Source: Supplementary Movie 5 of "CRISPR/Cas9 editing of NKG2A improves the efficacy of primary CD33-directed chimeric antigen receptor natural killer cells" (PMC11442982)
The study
The authors take primary human natural killer (NK) cells from healthy donors' blood, give them a chimeric antigen receptor against CD33 (CAR33) with a lentivirus, knock out KLRC1 (which encodes the inhibitory receptor NKG2A) with CRISPR/Cas9, and test how these cells act on acute myeloid leukaemia cells.

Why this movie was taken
It is one of a set of five live-imaging co-culture recordings. The others show leukaemia cells alone, or with non-transduced, KLRC1-knockout or CAR33 NK cells. Here the NK cells carry both changes (CAR33-KLRC1ko) and are mixed with the human leukaemia line OCI-AML2 at an effector-to-target ratio of 0.5:1. NK cells are unstained. Viable OCI-AML2 cells are green (GFP); red is Annexin V dye, which labels apoptotic cells. Single panel, IncuCyte S3, 10x, fibronectin-coated well, fluorescence over a grey transmitted-light image. Images were acquired every 30 min; the printed clock runs from 0 to 26.5 h. Scale bar 400 µm; field 1.75 x 1.29 mm.

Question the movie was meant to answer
What happens to the leukaemia cells over time in co-culture with these NK cells, in number, arrangement and Annexin V labelling?

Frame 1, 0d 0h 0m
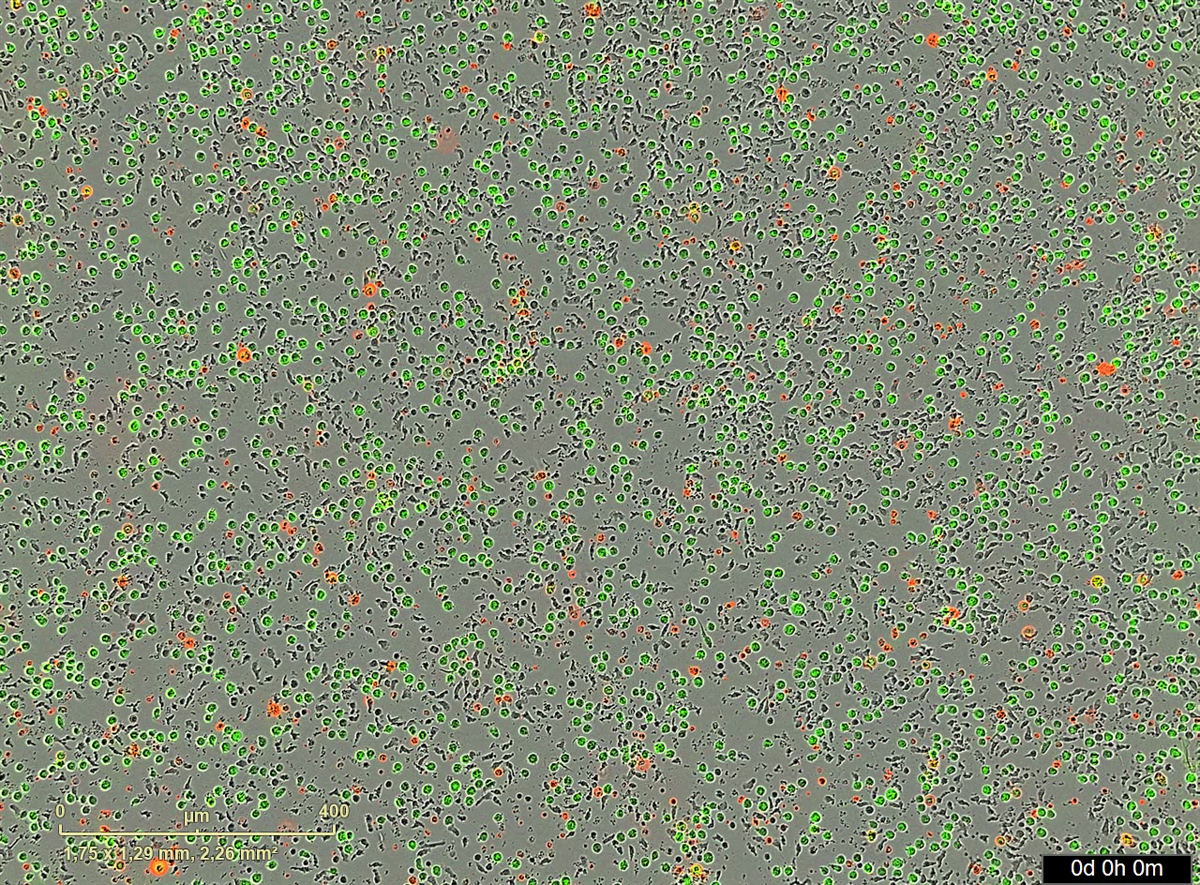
Two human cell populations share this well: OCI-AML2 leukaemia cells, round and GFP-positive while viable, and unlabelled NK cells, probably the small, elongated or irregular bodies crawling on the fibronectin between them. An NK cell normally weighs activating against inhibitory signals at each contact. When activation wins, it forms a synapse and releases perforin and granzymes, or engages death receptors, and the target enters apoptosis. These NK cells are biased toward killing in two ways: CAR33 gives an activating signal on binding CD33, and loss of KLRC1 removes NKG2A, which otherwise restrains them when it meets HLA-E. OCI-AML2 is a demanding target: it carries much CD33 but is relatively insensitive to unmodified NK cells (PMC9007937). The experiment asks whether the leukaemia persists against such effectors when NK cells are nominally outnumbered two to one.

At the start the leukaemia population is largely intact. About 1,650 GFP-positive cells, smooth-edged, spread across the field singly or in small loose groups, with NK cells already interspersed and many touching them. Annexin V, which binds phosphatidylserine exposed on dying cells, marks a scattered minority, much of it small GFP-negative bodies and a few cells that still hold GFP. It covers over twice the area seen at 0 h in the companion well of leukaemia cells alone, so much of it probably comes from dying cells in the NK preparation or from killing before the first image, not only from spontaneous leukaemia death. It is the baseline for judging later death.

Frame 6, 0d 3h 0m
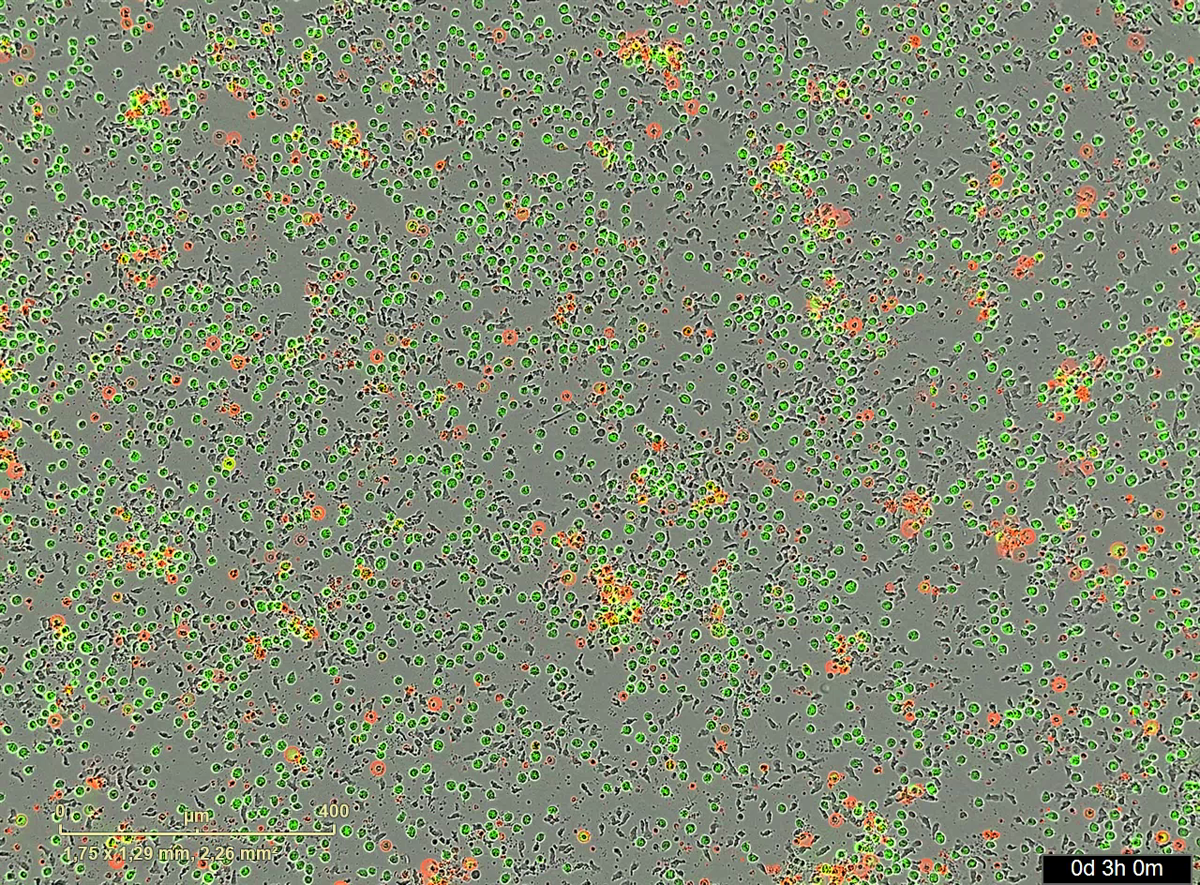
The NK cells have begun killing, and the death is concentrated where cells gather. Annexin V coverage doubles within the first 1.5 h, as the scattered population starts to draw into small mixed clumps, and by 2 to 3 h these are compact knots of leukaemia cells and unlabelled cells, with cleared fibronectin opening nearby. Many cells in the knots carry both GFP and Annexin V, so leukaemia cells are exposing phosphatidylserine before losing their cytoplasmic GFP. Other Annexin V-positive cells are swollen, pale and without GFP, probably with ruptured membranes.

Matching knots and a matching early Annexin V rise appear in the companion well with non-transduced NK cells but not with leukaemia alone. Gathering and first death therefore depend on NK cells, but need neither CAR33 nor KLRC1 loss; integrin adhesion or chemokines may do the gathering, perhaps strengthened here by CAR33–CD33 contact. In work on other targets, lytic granules kill rapidly after one sustained contact while Fas ligand acts slowly (PMC5216932), so onset within a couple of hours suits granules, though the movie cannot separate them. The number of GFP-positive cells has not fallen, so killing is still local and at most keeps pace with proliferation.

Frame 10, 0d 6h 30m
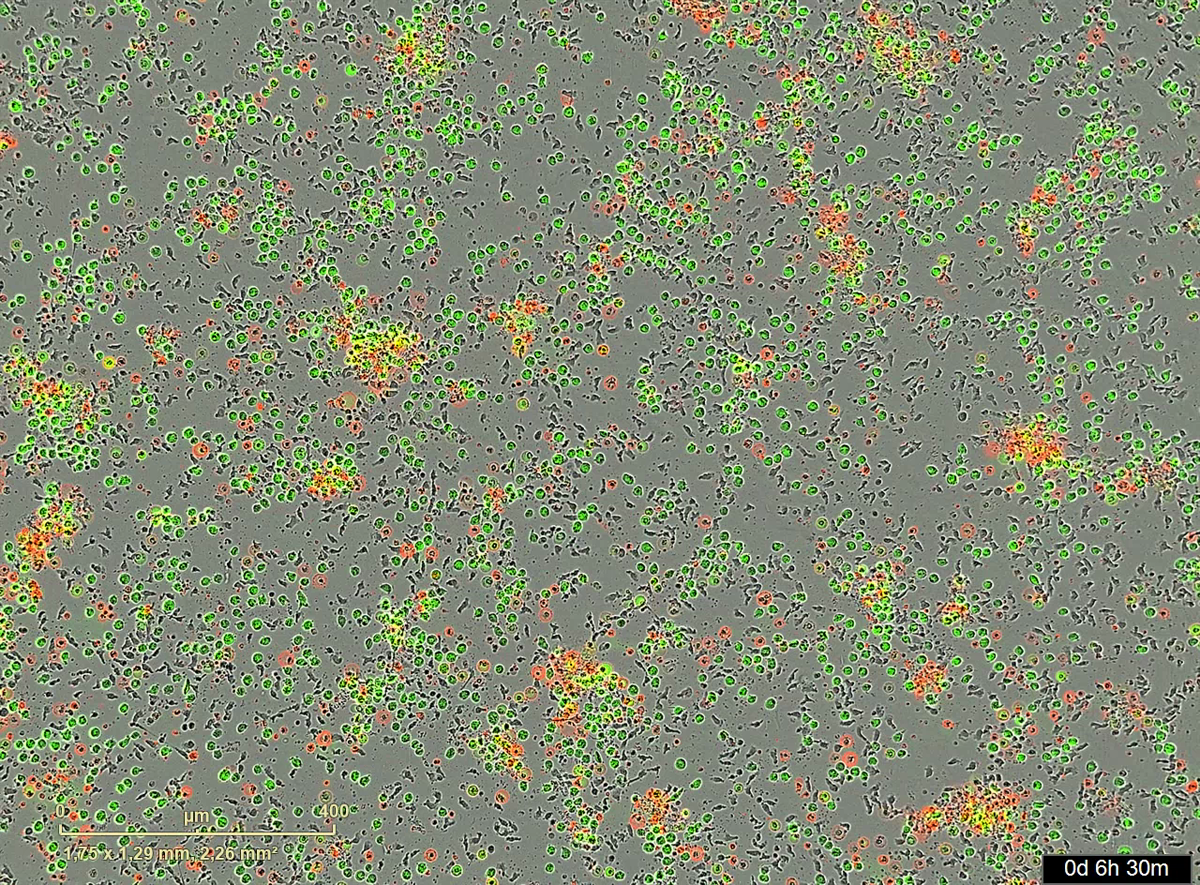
The NK cells and leukaemia cells are building larger aggregates, and death grows with them. Two neighbouring Annexin V-rich knots draw together and merge between 3 and 4 h, then persist as one dense cluster, so aggregates grow partly by fusion as well as by recruiting single cells. The number of clusters changes little, but the area they cover more than doubles between 3 and 6.5 h. Most large clusters now mix Annexin V-positive and GFP-positive cells, often with still-viable leukaemia cells at the edges, as if fresh targets keep joining where killing is under way; at this magnification, piled cells can also mimic double labelling.

Between clusters, the fibronectin has lost many GFP-positive cells but keeps numerous elongated, Annexin V-negative NK cells, which probably remain free to search and kill again. Some isolated leukaemia cells show only dim GFP, probably leaking it through failing membranes. Net loss becomes detectable only after about 4 h: countable GFP-positive cells are down by roughly a sixth at 6.5 h but remain plentiful, and since gathering both empties the open areas and hides cells in piles, this thinning overstates the killing.

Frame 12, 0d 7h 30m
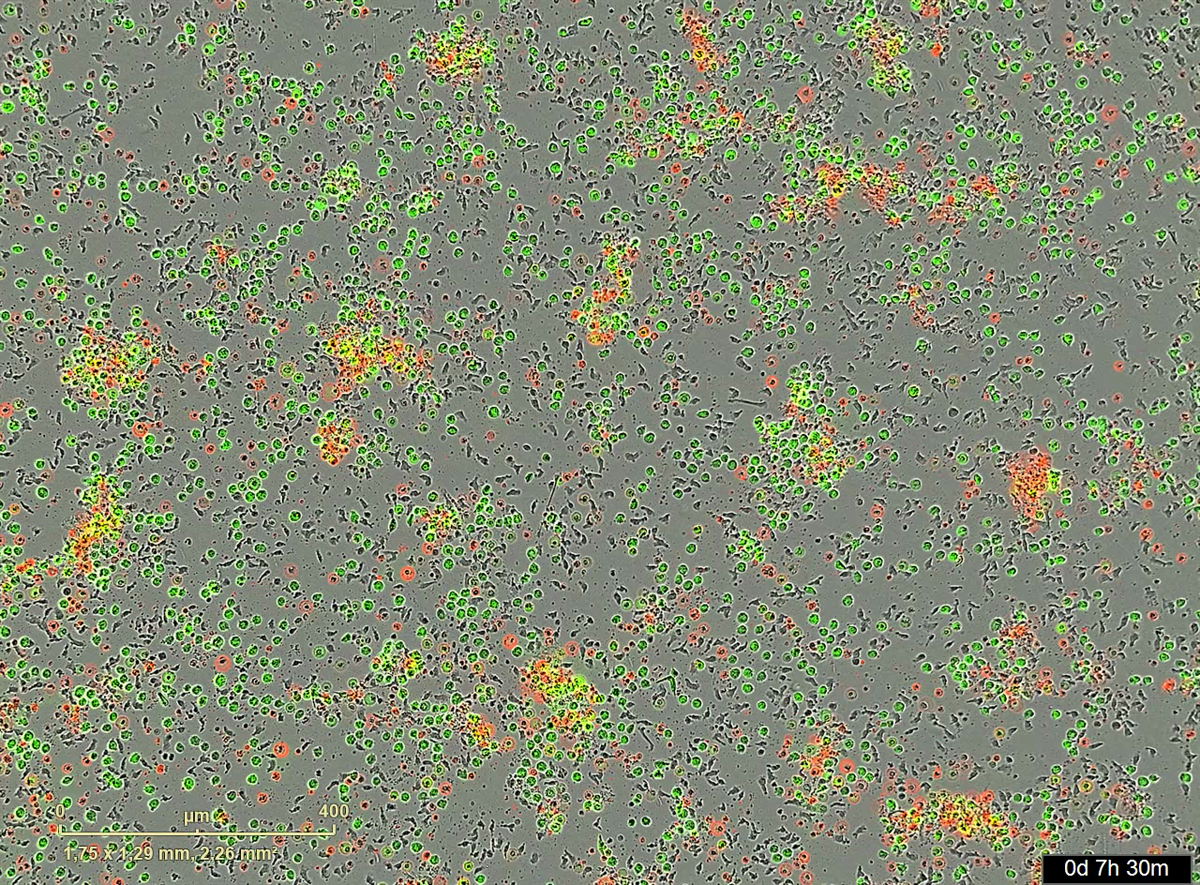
The NK cells and leukaemia cells keep reorganising into aggregates, and these now appear to be at different stages of killing. Right of centre, a loose group becomes a dense cluster of mostly GFP-positive cells with unlabelled cells among them and only a small Annexin V-positive part, suggesting that leukaemia cells gather before most of them expose phosphatidylserine. The older compact cluster near the right edge is mainly Annexin V-positive, with GFP-positive cells left mostly along one side, so most of its targets are probably dying or dead.

Whole clusters also shift by tens of micrometres in different directions, and several knots in the upper right now form a broken band. Uniform stage drift would not do this; crawling NK cells could pull on the clusters, though local fluid flow could also move loosely attached cells. Many single GFP-positive cells remain between clusters, so any net loss of leukaemia over this hour is modest.

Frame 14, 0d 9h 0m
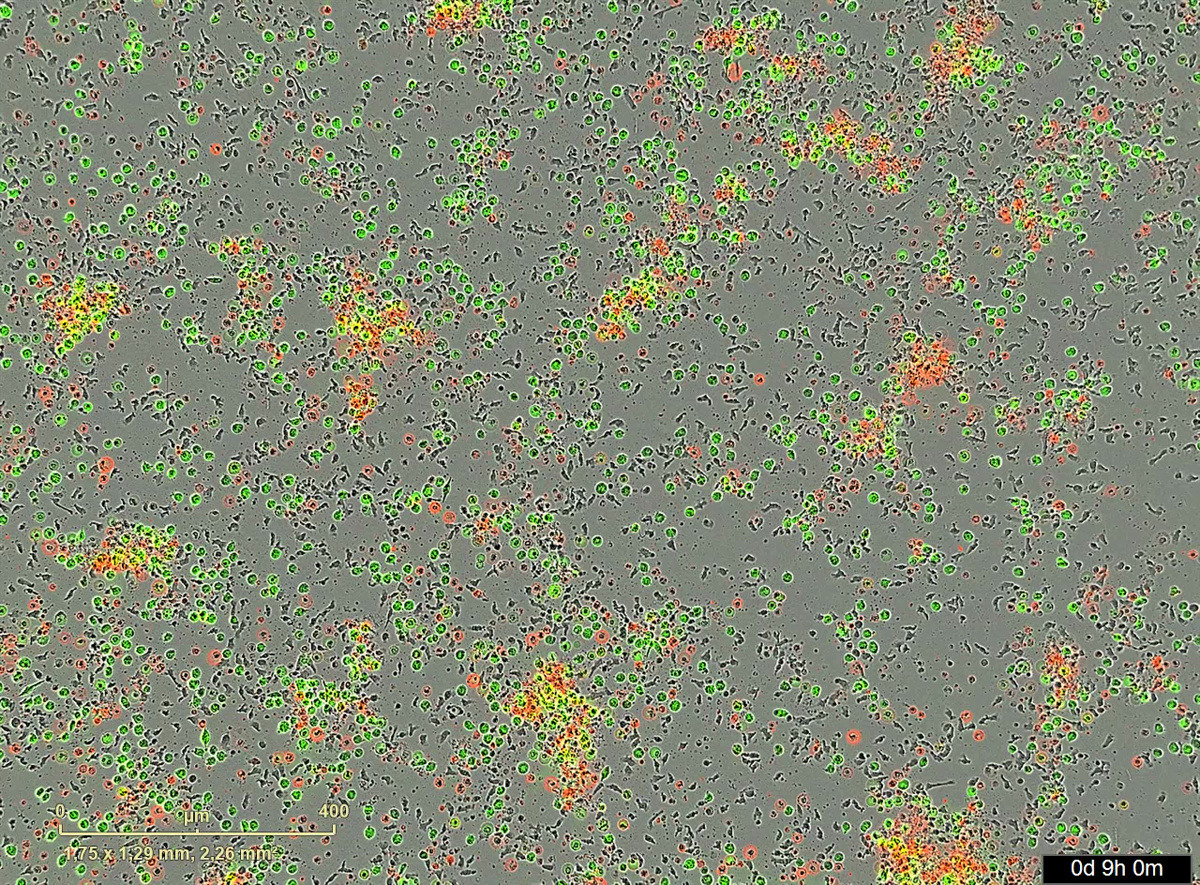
The NK cells are finishing off individual aggregates while pulling others together. In the Annexin V-rich cluster near the right edge, the GFP-positive cells along one side first overlap with Annexin V at 8 h and are nearly gone by 9 h, as expected if the last viable targets expose phosphatidylserine and then leak GFP, though some may simply have detached. What is probably the loose, mostly GFP-positive group right of centre is now smaller and mixed with Annexin V, supporting the idea that gathering precedes death.

These two aggregates approach until only a loose trail of cells separates them. The compact one travels over 200 µm in 1.5 h, within reach of crawling NK cells dragging it, although local flow remains possible. Near the lower right edge, two aggregates fuse, whereas the broken upper-right band separates rather than consolidating. Fewer free GFP-positive cells remain between the right-hand clusters, while Annexin V-negative NK cells persist there, so effector survival is not obviously limiting.

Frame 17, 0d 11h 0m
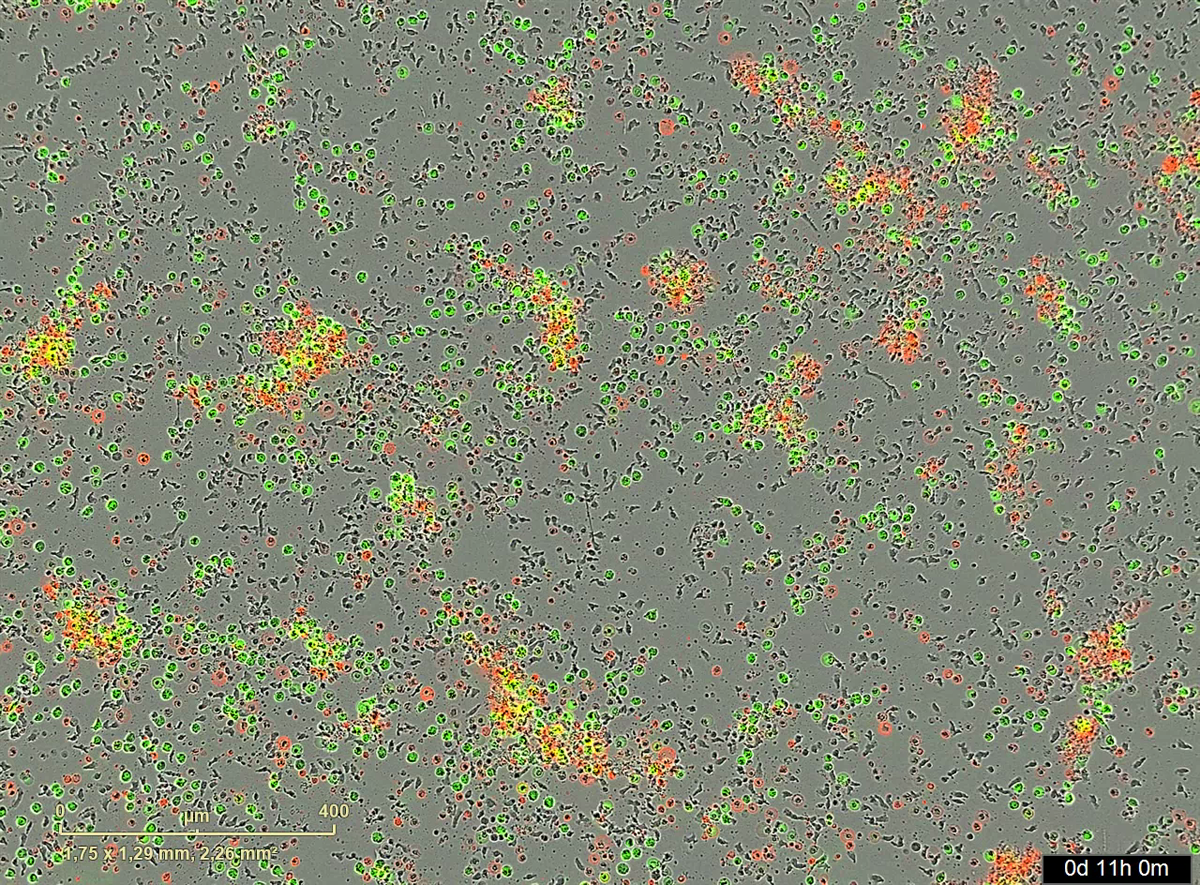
The NK cells keep clearing leukaemia cells, and the aggregates behave less like steadily growing masses than like loosely bound, remodelling clusters. On the left, a small Annexin V-rich knot joins the larger mixed aggregate above it by 9.5 h and stays with it. The two right-hand aggregates also link up by 9.5 to 10 h, yet at 11 h this region holds separate clusters, so that junction probably broke, qualifying the earlier picture of steady consolidation. NK cells pulling in different directions on weak adhesions could do this, as could flow.

New small clusters gather from looser cells, including an Annexin V-rich one near the centre that becomes compact between 10 and 11 h. Free GFP-positive cells thin out, notably in the upper left and right half, though many survive in the lower left. The large lower-right aggregate mostly leaves the field, so its disappearance is not evidence of killing. Most remaining clusters still mix GFP with Annexin V, so killing is incomplete.

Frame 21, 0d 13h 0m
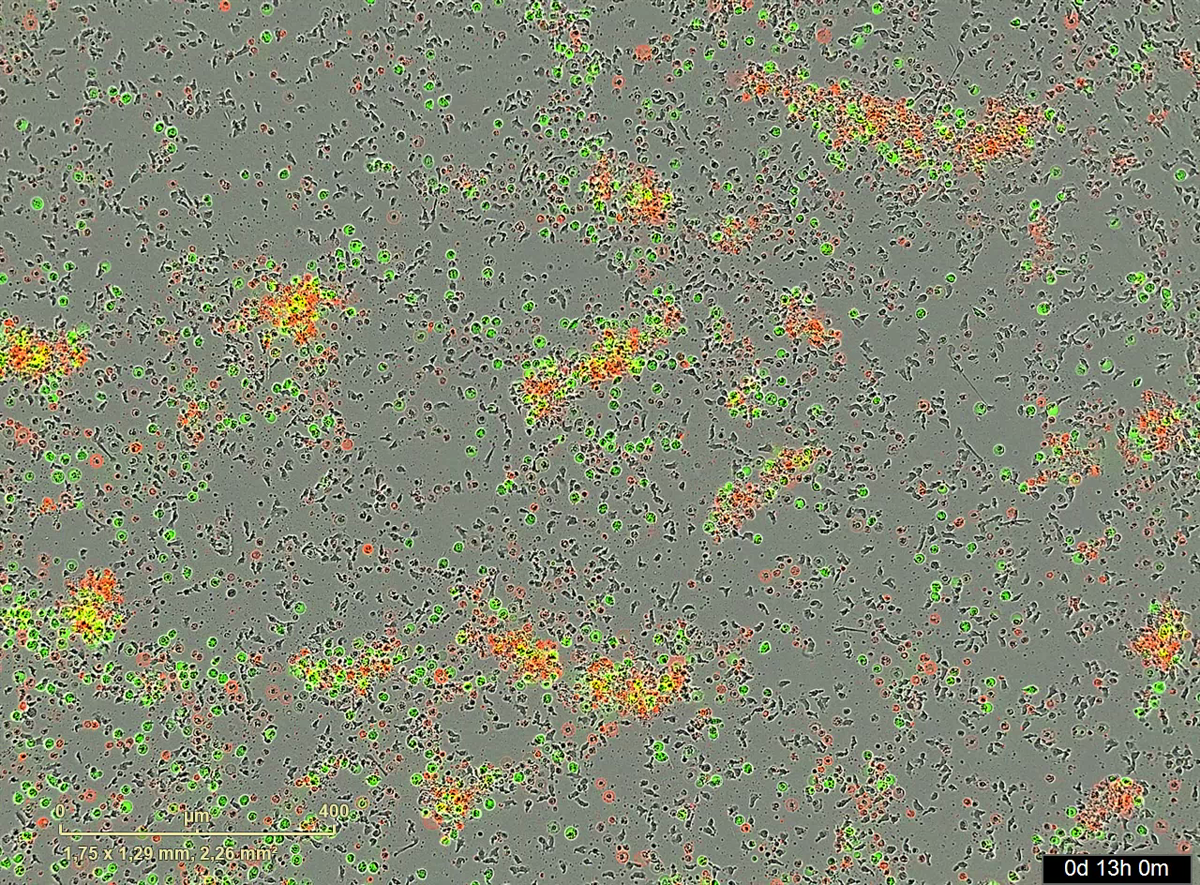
The NK cells are still bringing leukaemia cells together and killing them, and the free targets that remain are now being depleted. A small, GFP-rich group left of centre shifts about 150 µm and probably joins the lower end of the central aggregate by 12 h. That end still carries many purely GFP-positive cells at 12 h, but by 13 h most of its GFP overlaps Annexin V, again suggesting that gathering precedes phosphatidylserine exposure. In the upper right, the separated band segments and neighbouring cluster now fuse into one long, Annexin V-rich aggregate. The long lower aggregate instead divides into two lobes, so cohesion remains reversible, as expected if NK cells pull on weak contacts, though flow is still possible.

Free GFP-positive cells thin even in the lower left, their earlier refuge. Because aggregates have not grown richer in viable GFP-positive cells, gathering alone probably cannot explain this loss. Elongated, Annexin V-negative NK cells remain widespread, probably leaving ample effectors for the scattered survivors.

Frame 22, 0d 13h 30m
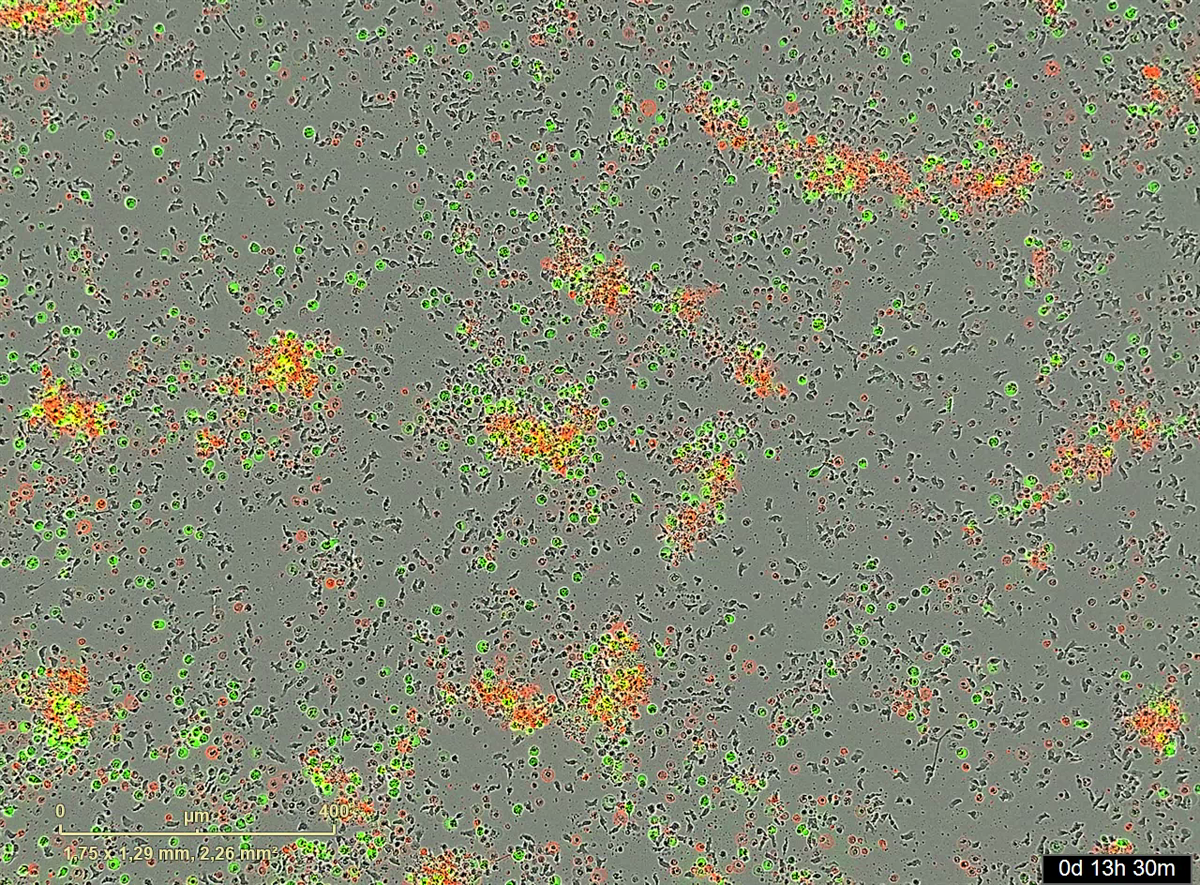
The NK cells and leukaemia cells keep the same mixed clusters through this half hour, while the intact population goes on shrinking: countable GFP-positive cells fall by about a tenth, much the pace of the preceding hours. The elongated central aggregate contracts into a rounder one, with single GFP-positive cells and unlabelled cells gathered closely around it, especially at its upper left, so fresh targets probably remain within NK reach. The right lobe of the lower aggregate reshapes from broad to upright but stays separate from the left, and two right-hand clusters join into a chain.

Nearly everything also shifts downward together: aggregates, isolated GFP-positive cells and isolated Annexin V-positive cells all move by roughly 65 to 85 µm, and a faint mark on the well bottom appears to shift equally. Dying cells cannot crawl, so this shared step is field repositioning rather than flow or NK pulling. What remains after allowing for it, such as the central aggregate moving left and a left-hand one moving right, together with the shape changes, is real rearrangement by NK traction or flow. An aggregate entering at the upper left edge is therefore not new clustering.

